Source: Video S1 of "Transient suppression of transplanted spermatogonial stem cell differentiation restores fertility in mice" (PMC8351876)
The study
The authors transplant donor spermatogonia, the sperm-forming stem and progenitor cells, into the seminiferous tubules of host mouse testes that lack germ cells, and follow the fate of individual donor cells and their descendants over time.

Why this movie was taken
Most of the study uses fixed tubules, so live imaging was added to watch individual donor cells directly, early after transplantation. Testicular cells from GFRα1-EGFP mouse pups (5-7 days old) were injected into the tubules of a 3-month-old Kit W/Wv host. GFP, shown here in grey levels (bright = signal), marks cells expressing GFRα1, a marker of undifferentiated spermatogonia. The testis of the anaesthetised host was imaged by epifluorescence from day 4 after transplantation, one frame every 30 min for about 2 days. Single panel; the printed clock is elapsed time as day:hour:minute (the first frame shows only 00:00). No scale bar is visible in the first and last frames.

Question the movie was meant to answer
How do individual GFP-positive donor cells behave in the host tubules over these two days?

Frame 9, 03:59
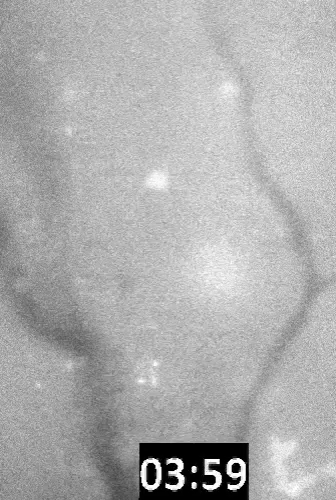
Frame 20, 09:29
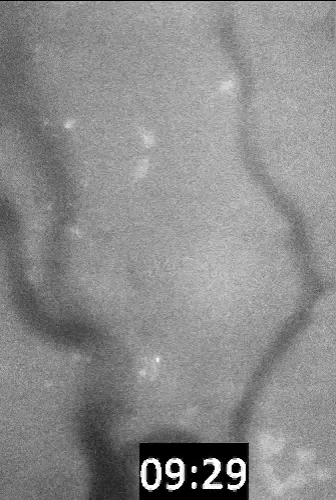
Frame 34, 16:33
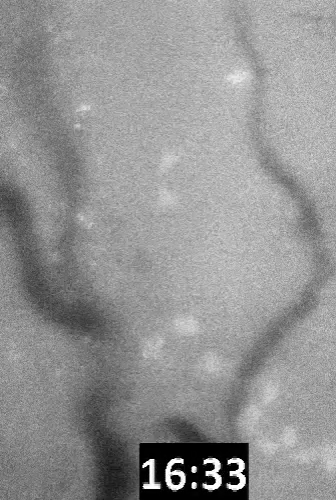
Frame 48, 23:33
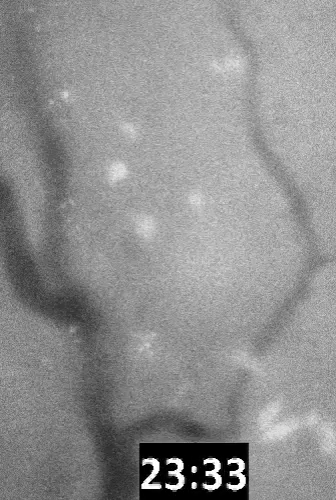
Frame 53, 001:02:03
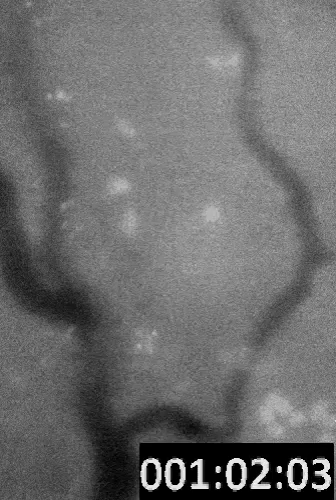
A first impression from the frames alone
Sisters of one division stay paired for about 16 hours, then part without recoil. Frames show one compact cell at 04:29, two bodies by 05:59, a travelling pair until about 22:03, and sisters about five cell lengths apart at 23:33 that do not come back together. Established knowledge in the notes: single GFRα1-positive cells in intact testes nearly always divide incompletely, and syncytia often fragment. Inference: a bridge may have broken live in a transplanted clone, turning a transient pair into two single cells. Delayed abscission, or complete division followed by joint wandering, remains possible because bridges are unresolved. If common, donor pairs in fixed tubules at this stage would not be reliable evidence of commitment to a syncytium.

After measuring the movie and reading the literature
Daughter cells linger together, then go separate ways
After one transplanted sperm stem cell divided, its two daughters touched for about four hours, stayed loosely near each other for about twelve more and then separated; the source paper already plots this clone and counts such pairs breaking into single cells.

What cannot be tested comes first: the movie carries no bridge marker, so whether these daughters were ever joined by an open bridge is unknown. What is seen is one clone.

Transplanted GFRa1-positive spermatogonia move on the tubule wall, divide and die. Here a single compact cell followed through frames 2-11 becomes two lobes at frame 12 and two dimmer bodies at frame 13. Between frames 46 and 50 their distance rises from 69 to 122 px, about 56 to 99 um by the scale bar of Fig. 3A, and they do not meet again while both are visible.

'Paired for about 16 hours' is too strong. The sisters touch for about four hours, then sit 27-49 um apart for about twelve. A test against random lines detects the contact in 6 of 7 frames, a faint excess in 5 of 11 frames up to frame 30, and nothing in 18 later frames. The faint excess favours a lasting link, though blur could cause it. Co-movement of the sisters, which I first counted in favour of a link, does not survive one of the drift corrections. Two cells of different origin later stayed 29-43 um apart for about four hours, so loose proximity proves little. Recoil cannot be judged at one frame per 30 minutes.

The paper already has the event. Fig. 3A plots this movie and its white fork matches this clone. Fig. 3D counts seven A_paired fragmentations, about one per 20 hours of pair time, and Fig. 4 models it. That early donor pairs are transient follows from these counts and from Hara 2014.

What remains is method. The source calls a bridge intact after more than 6 h within 30 um; Hara used 12 h. This pair's first unbroken run is about 4.5 h, or about 7 h with 10% tolerance. A second clone goes from 30 to 70 um within 2.5 h, but it rises from out of focus and may be an older pair. A third pair stays together in the frames sampled. Two borderline clones in one movie cannot show that complete division is common.

I put bridge formation then breakage at about 0.6, mostly from published rates rather than these pixels, and complete division or slow abscission at about 0.35. The finding is ordinary for this system and already plotted.

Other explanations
1) Complete division or slow abscission followed by wandering on the same patch: about 0.35. For: short contact; failure of a strict 6 h proximity rule; nothing between the bodies after frame 30. Against: rarity in intact testes (2 of 35); faint signal in frames 20-30; with 10% tolerance (40 px) the run is about 7 h and passes.
2) Two overlapping unrelated cells at 04:29: below 0.03. Against: one compact body through frames 2-11, two dimmer ones afterwards.
3) Identity swap with brighter newcomers after frame 43: below 0.05. Against: four separate peaks in frames 44-56; links were made by hand.
4) Drift creating the parting: below 0.03; distance is measured within each frame. Drift does undermine the co-movement test.

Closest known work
Nearest: PMC8351876 (source, opened): same movie, clone and event class. Left as new: only the distance curve and its position relative to the proximity rule.
PMC4010676, Hara 2014 (opened in passages): live GFRa1-EGFP cells in intact testis, incomplete division then fragmentation, complete division in 2 of 35; same behaviour, slower, untransplanted; bridge rule 30 um for more than 12 h.
PMC12151898 (opened in passages): aged testes, filmed up to 8 h; division and migration, not this event in what I read.
PMC3744460 and PMC3374785 (openings only): JMJD3 and cyst fragmentation; TEX14-null stem cells without bridges. Not opened.

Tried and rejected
Overlap before division; repeated frames; label swap; drift as cause of parting. Withdrawn: sister co-movement as evidence of linkage, because it falls from 0.44-0.57 to 0.15 (p=0.06) under another drift correction. Narrowed: 'no signal between the bodies after frame 22', because the random-line test shows a faint excess to frame 30. Withdrawn: that a bridge more likely broke early. The control pair of different origin shows loose proximity is weak evidence of linkage.

